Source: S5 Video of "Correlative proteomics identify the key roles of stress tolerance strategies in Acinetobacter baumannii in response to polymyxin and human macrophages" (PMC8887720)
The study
The authors use proteomics to study how the multidrug-resistant bacterium A. baumannii AB5075 and human macrophage-like cells respond to each other and to the antibiotic polymyxin B, then test bacterial transposon mutants for survival under the drug.

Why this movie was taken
It is one of six movies comparing wild-type bacteria with a mutant in the stringent response gene spoT, each at 0, 0.25 or 0.5 mg/L polymyxin B. This one is wild-type AB5075 at 0.5 mg/L (2× the minimum inhibitory concentration). There are only bacteria, no macrophages, in RPMI medium with serum in a chamber slide at 37°C. Single greyscale panel with black side bars; no fluorescent marker is mentioned. Inverted microscope, 20× magnification, one image every 10 min for 24 h, played at 7 frames per second. A clock in seconds is at bottom left; no scale bar. Some of the file's frames are repeats.

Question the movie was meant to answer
How do the number and size of wild-type cells behave over 24 h in this drug concentration?

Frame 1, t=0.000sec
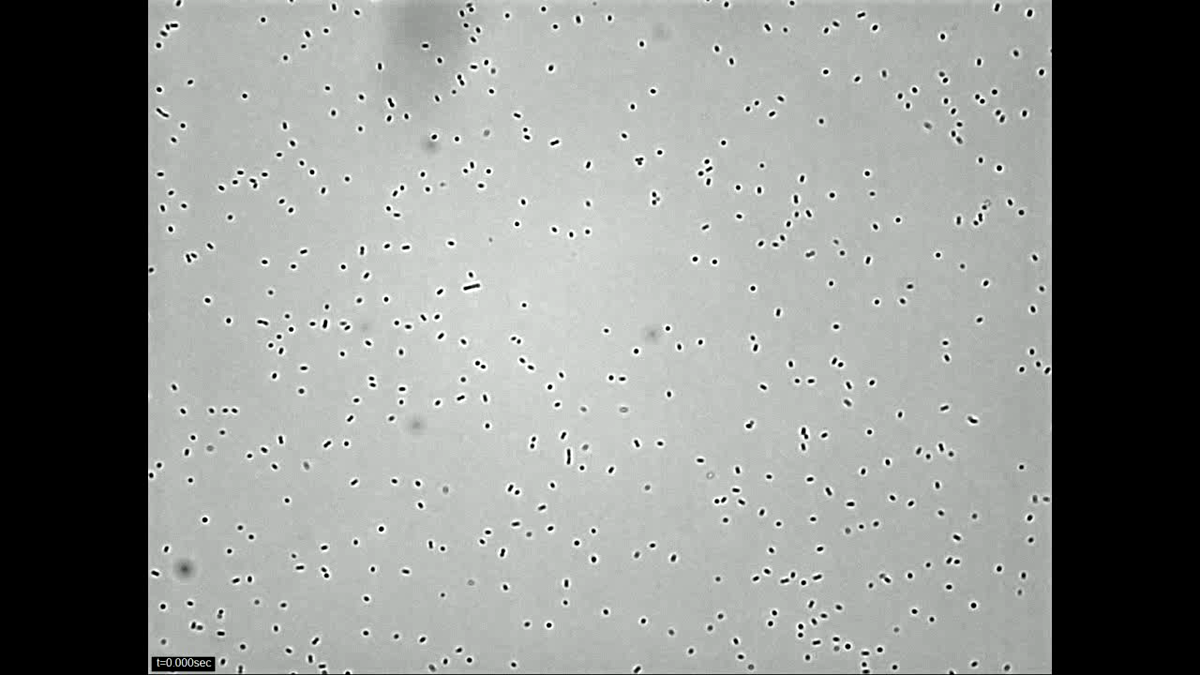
The wild-type Acinetobacter baumannii cells are scattered over the chamber floor as a sparse, mostly intact population at the start of polymyxin B exposure. This Gram-negative bacterium grows as short rods that elongate, build a septum and split; in rich conditions it can do so in well under an hour. Its outer membrane carries lipooligosaccharide, whose negatively charged lipid A is held together by divalent cations. Polymyxin B, a cationic lipopeptide, displaces those cations and disrupts first the outer and then the inner membrane. At twice the MIC most cells should be stopped or killed, unless they tolerate the drug or a resistant subpopulation remodels its lipid A. SpoT, intact here, adjusts the alarmone (p)ppGpp, which slows growth under stress.

Several hundred cells lie singly or in pairs, with no microcolonies. Most are plump coccobacilli, dark with a bright rim, implying dense cytoplasm still held inside the envelope. Constricted doublets suggest recent or unfinished division, and a few long rods or chains have grown without separating. Occasional pale, hollow-looking bodies may be cells that have already lost contents, though some could simply lie out of focus. One frame cannot show viability; regrowth, lysis or swelling will have to reveal it.

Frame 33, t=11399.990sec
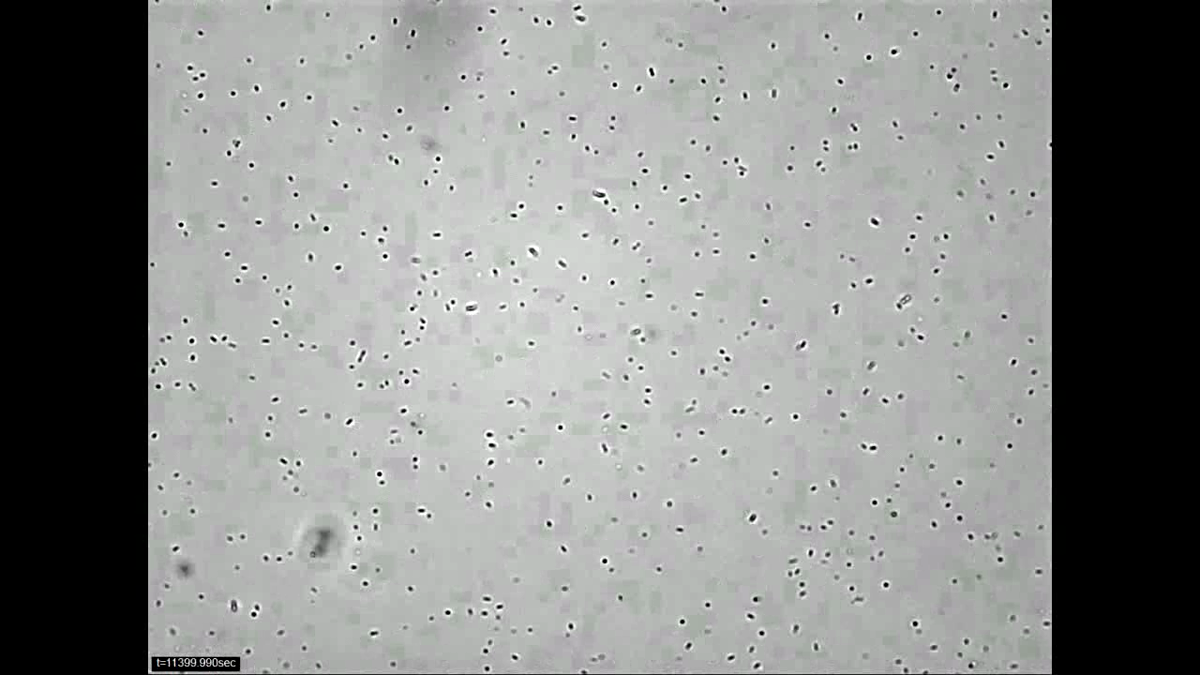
The wild-type population is held in check: after about 3 h 10 min in polymyxin B it still numbers several hundred scattered cells, with no microcolonies and no clear net increase. Unchecked growth should have given several doublings by now. Stasis, or slow division balanced by death or detachment, would both fit; the cells shift position between frames, so individuals cannot be followed.

The cells have also become more uneven. Many are now small, nearly round dots, and the plump rods and doublets are scarcer, which could reflect division without regrowth or shrinkage, though upright cells and softer focus may exaggerate it. Grey, faint bodies are more common, and a few enlarged cells have pale centres inside a dark outline. These have probably lost dense cytoplasm through a permeabilised envelope, as polymyxin damage would predict. Many compact dark cells remain, so there is no wholesale lysis; whether those survivors are viable is still unknown.

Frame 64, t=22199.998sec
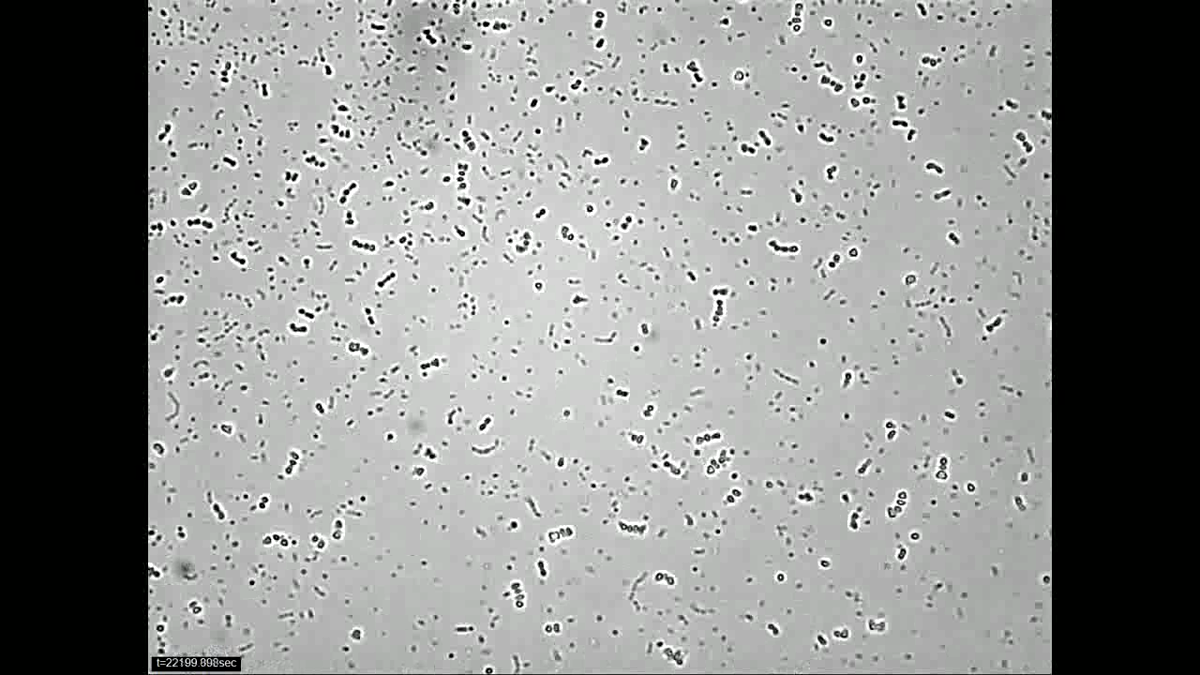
The wild-type population is now growing despite polymyxin B at twice the MIC, so the earlier stasis was a delay, and at least some cells were viable. By 6 h 10 min cells are about three times as numerous as three hours before, with the steepest rise in the last hour; settling from the medium may add to the count.

Growth takes two forms. Enlarged cells appeared first, as thick doublets and then chains of three or more round units, many with pale centres. They seem to gain mass and constrict but fail to separate, and their swelling suggests a weakened envelope. Later, many small, slender rods and thin, curved chains accumulated, densest in one region, which hints at local proliferation.

The slender cells may be a tolerant or lipid A-modified subpopulation, while the swollen ones grow under drug damage. In A. baumannii, failed septation with chaining also occurs when the cell-wall synthase PBP1A is lost, a change that helps colistin-selected cells survive without lipooligosaccharide (PMC8545086), but nothing here shows that mutation. Loss of free drug to serum and dead cells could also permit regrowth. The movie cannot separate these, and the pale-centred cells may be dying.

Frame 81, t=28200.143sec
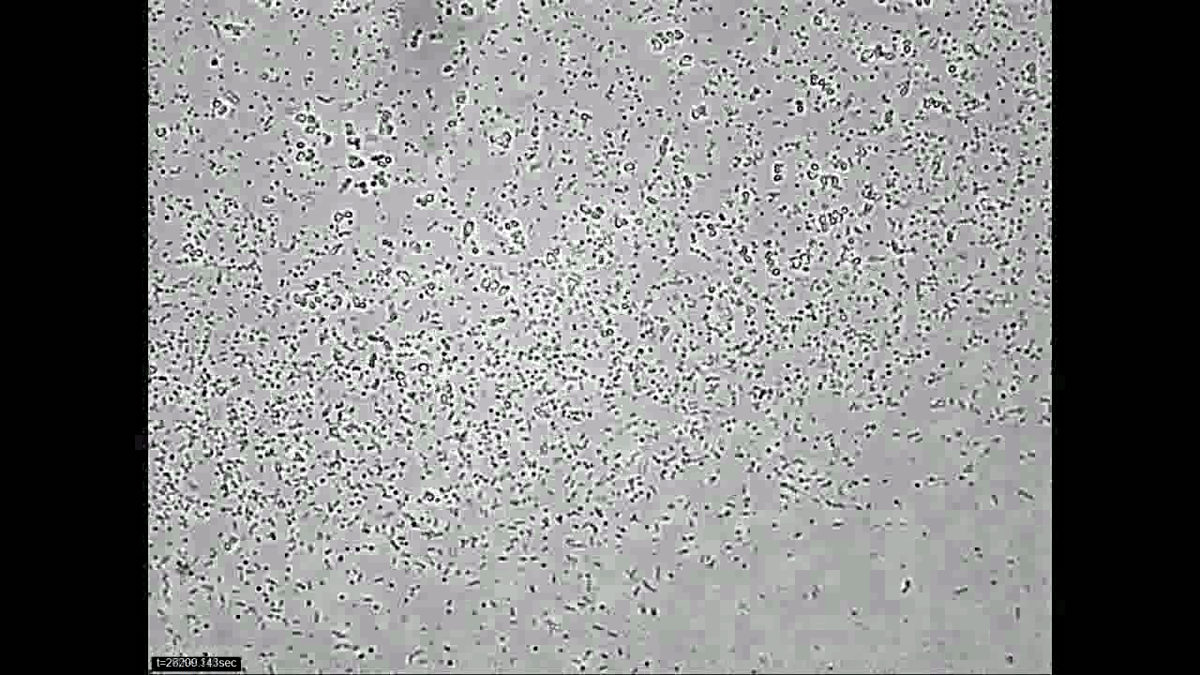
The wild-type population is now expanding rapidly in polymyxin B, and small cells make up nearly all of the gain. By 7 h 50 min about two and a half times as many cells cover the floor as 100 minutes earlier, with the steepest rise in the last 40 minutes. Division probably drives this, but the crowd advances as a broad front across the field, faster than non-flagellated cells dividing in place should spread. Drift or settling of cells grown elsewhere in the chamber probably contributes, which weakens my earlier suggestion of local proliferation and prevents a doubling-time estimate.

The swollen cells persist as a minority of clusters with pale centres, while dark, thick doublets have become scarce. They have largely gone from the now sparse area ahead of the front; drift, detachment or lysis could explain that. The small, compact cells appear to be dividing and separating more normally, consistent with tolerance, resistance or falling free drug.

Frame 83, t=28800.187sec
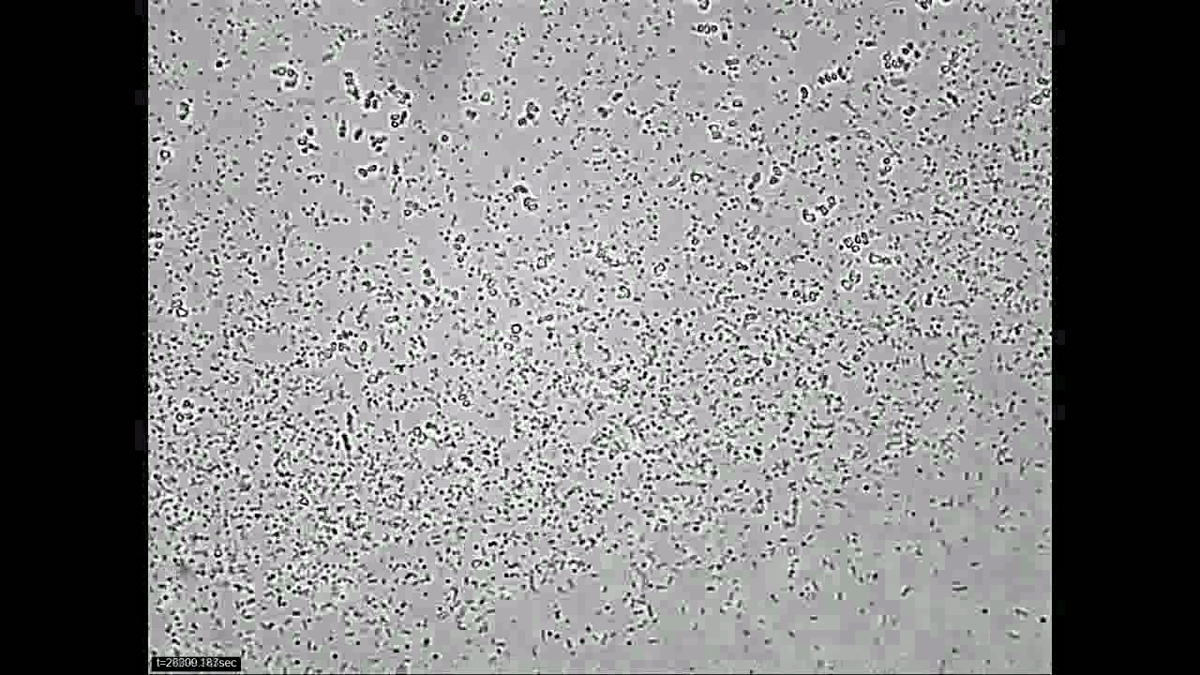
The small-celled wild-type population is mainly being redistributed over these ten minutes, while its number in view still climbs by roughly a tenth, the same pace as in the steps before. The crowded zone has pushed further into the sparse area ahead of it while the area behind has thinned. Growth in place could add cells at the front but would not empty the region behind, so this favours drift, probably by slow flow or convection carrying loosely attached cells. The local surge I described earlier therefore probably owed more to transport than I allowed, although the longer rise still suggests growth somewhere in the chamber.

The swollen, pale-centred cells and short chains persist behind the crowd but are fewer within its middle. Their clusters have changed position and arrangement too, so they appear not to be firmly anchored. Their local loss could be drift or lysis, and no individual can be followed to rupture. The compact cells remain dark and predominant, with no sign of renewed mass killing by polymyxin B.

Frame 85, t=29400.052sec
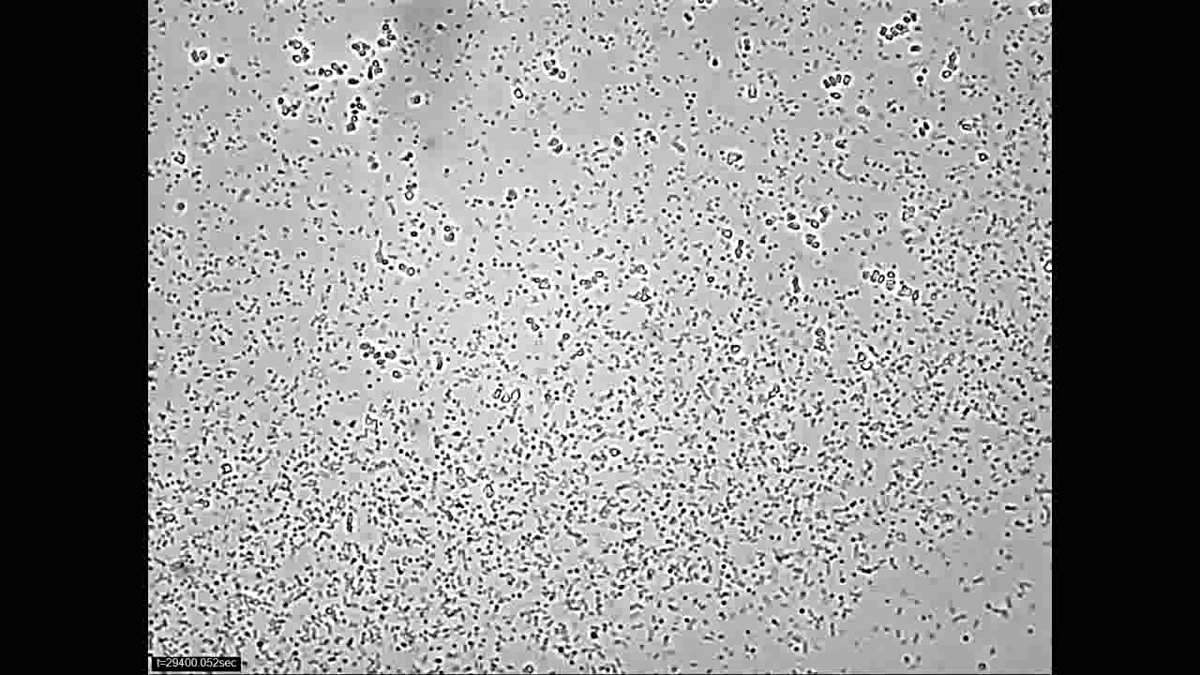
The small-celled population is still being carried in the same direction, with no clear net growth over these ten minutes. Cells have filled more of the formerly sparse corner ahead of the crowd while the area behind has thinned further, which supports drift over division as the main cause of local density changes. Within the crowd, dark dots mix with short rods and a few pairs. Some dots may be rods seen end-on, which would suit loosely attached or suspended cells, so their small size need not mean shrinkage.

The swollen cells remain in small clusters and short chains, mostly in the thinned area, several with pale centres inside a dark outline. Their units still hold together although the clusters are rearranged, probably because septation or daughter-cell separation is incomplete, although simple adhesion is possible. They look clearer than ten minutes ago, but the earlier image was more compressed, so this is not evidence of new swelling. No lysis is resolved, and the compact cells stay dark.

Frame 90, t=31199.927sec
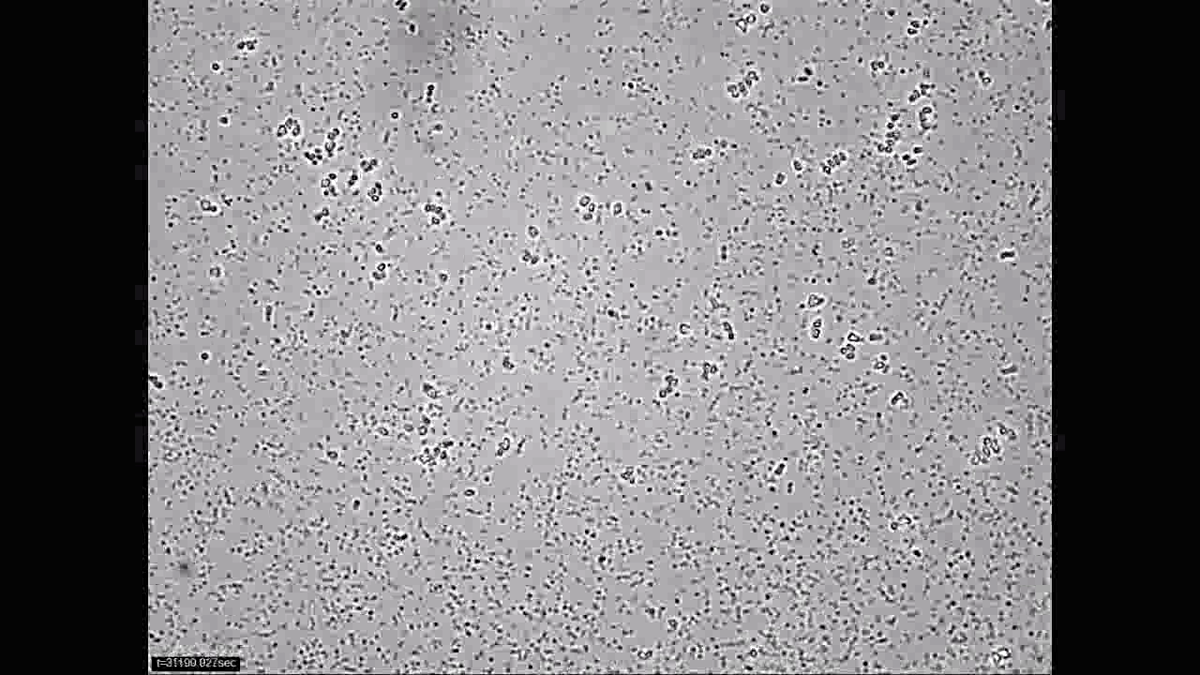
The wild-type population is being spread more evenly over the floor, with no clear net growth in these 30 minutes. Small cells now occupy the formerly sparse corner, while the dense crowd has thinned, so transport still dominates local numbers. Any division must be slow, offset by loss, or hidden by this movement.

The swollen cells are travelling too. Their loose group in the thinned area shifts roughly together in the crowd's direction, mostly in the last ten minutes, and other clusters now lie among the small cells. This shared movement suggests medium flow rather than independent motility, and makes drift a better explanation than lysis for their earlier scarcity within the crowd. Many still hold together as doublets or short chains with pale centres, which fits incomplete separation and envelope damage from polymyxin, though their viability is unknown. The small cells look fainter, but the image is heavily compressed, so shrinkage or loss of contents cannot be inferred.

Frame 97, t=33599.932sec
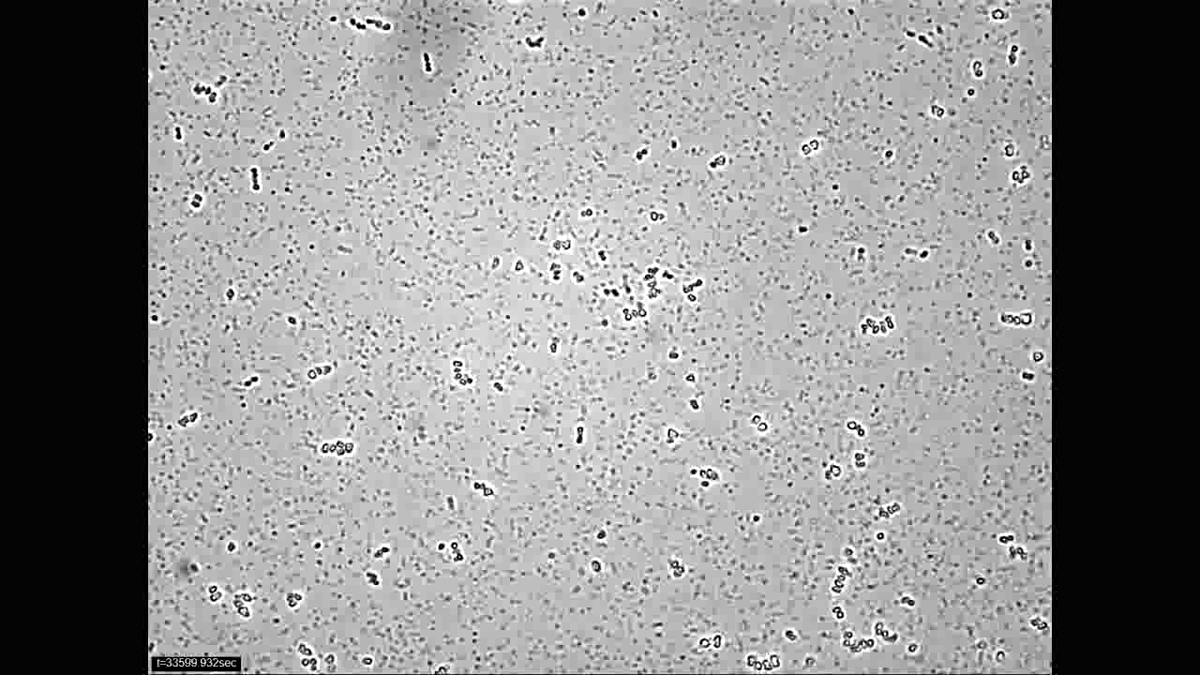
The wild-type population keeps two cell forms at 9 h 20 min, but the balance in view has shifted: large cells are more widespread, while small cells have lost their dense zone and lie almost evenly across the floor. This took about 40 minutes, with large-cell groups rearranged at each time point, so flow and settling probably still dominate. Net growth cannot be judged.

Many large cells are dark, thick doublets and short chains, alongside pale-centred units. Their return suggests that the scarcity I noted earlier was at least partly local and did not show that this form had been lost. Dark cells probably retain dense cytoplasm, whereas pale ones may be damaged by polymyxin; the persistent chains still fit growth with poor separation.

The small cells are now faint grey specks beside sharply outlined large ones. They may lie at another focal height, be thinner, or have lost contents. Since their faintness persists in a less compressed image, compression alone no longer explains it, but it does not establish death.

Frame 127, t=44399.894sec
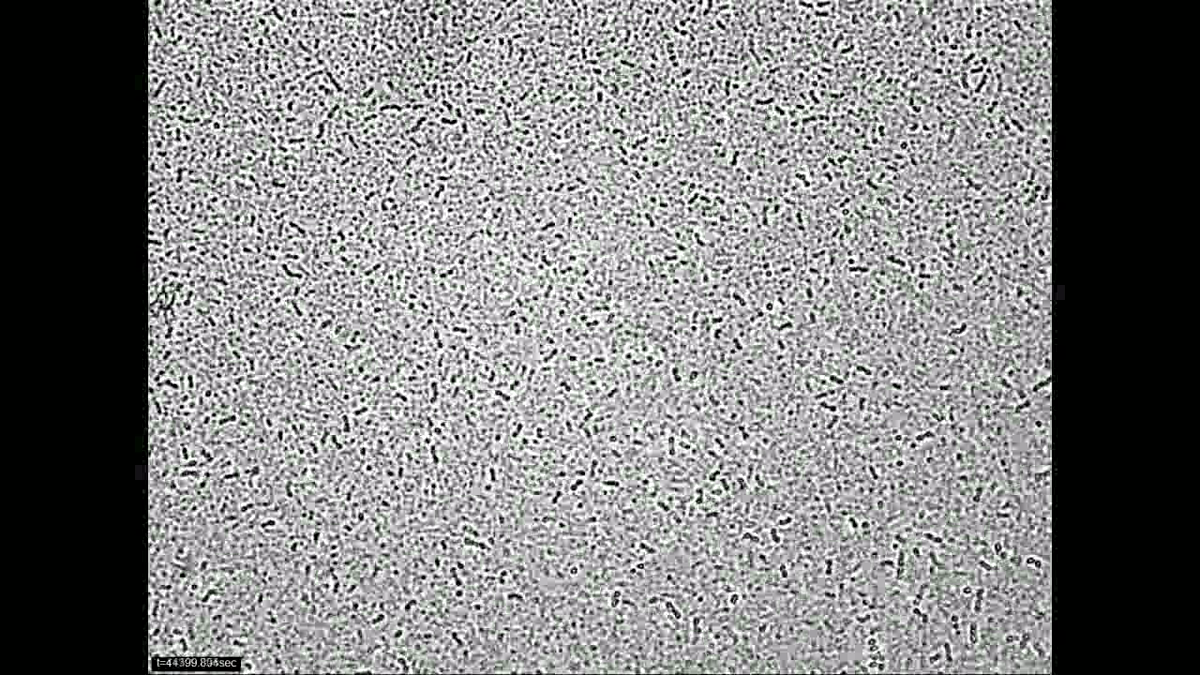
The wild-type population has escaped control by 12 h 20 min, and the regrowth is carried by dark, compact rods and doublets. Little changed for the first hour. Dark rods then became steadily commoner between about 10 h 20 min and 11 h 50 min, at widely spaced sites, as expected if cells were dividing throughout the chamber. In the last 30 minutes the cells in view rose about 1.7-fold, in every part of the floor at once, and nearly filled it. That is within one doubling for this strain, which takes about half an hour in the drug-free companion movie, so division alone could explain it; settling may add cells, and the coarse image texture may inflate the count.

These rods look solid and mostly separate as singles or pairs, suggesting an intact envelope and near-normal division. A resistant subpopulation with modified lipid A, or falling free polymyxin, could explain this. Swollen, pale-centred cells are now few, clearest in the sparsest corner; they may have been diluted, hidden, moved or lysed.

I earlier favoured the small cells as the dividing population, but they stayed faint and unchanged while the dark rods first increased, which weakens that view.

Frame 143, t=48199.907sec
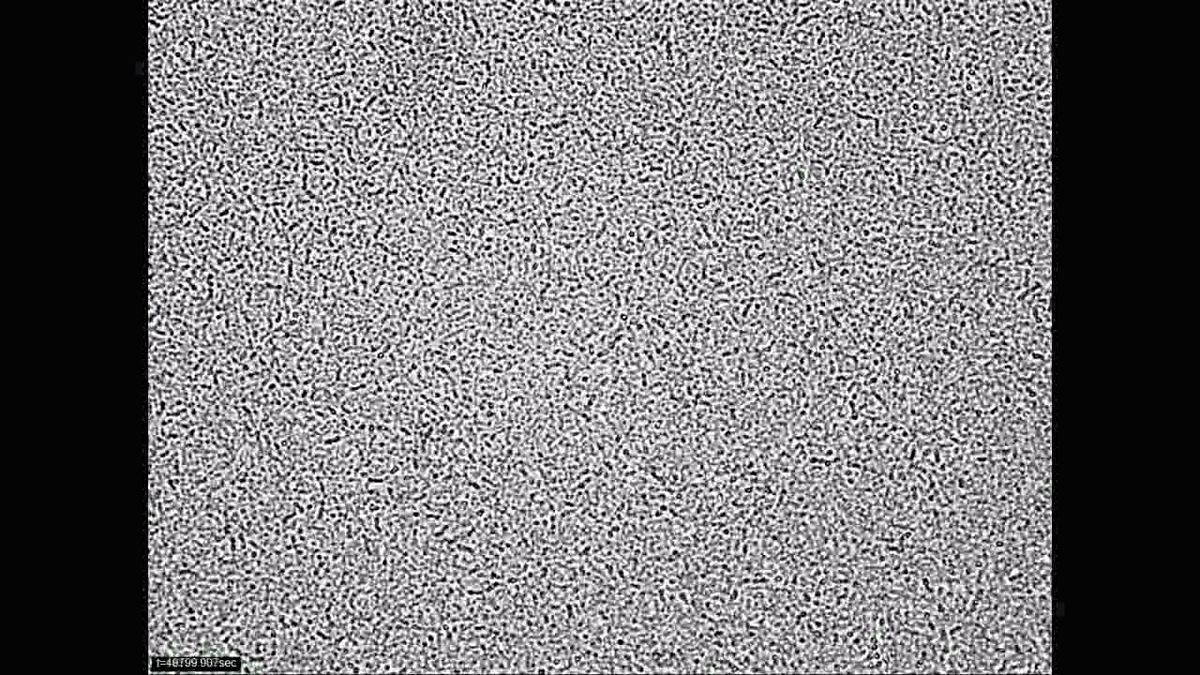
The wild-type population has grown into a near-continuous layer of cells, so polymyxin B at twice the MIC no longer restrains its expansion. The clock digits are smeared here, but the regular ten-minute spacing puts this frame at about 13 h 50 min, 90 minutes after the last. The last sparse corner filled mostly within the first 20 to 30 minutes, and density then became nearly even. Because the crowding persists everywhere instead of moving through as the earlier drifting front did, it supports chamber-wide division, with settling probably adding cells.

Little change is visible over the last hour or so, but cells now overlap optically, so growth could continue without showing and this is not evidence of stationary phase.

The cells look shorter and finer, and long dark rods stand out less. Rapid separation of daughters, or shortening as nutrients decline, could explain this, though overlapping halos may also hide cell length. Only scattered small pale-centred bodies remain visible; the swollen forms are probably outnumbered or obscured, and no lysis is resolved. Resistance and loss of free drug remain equally possible.

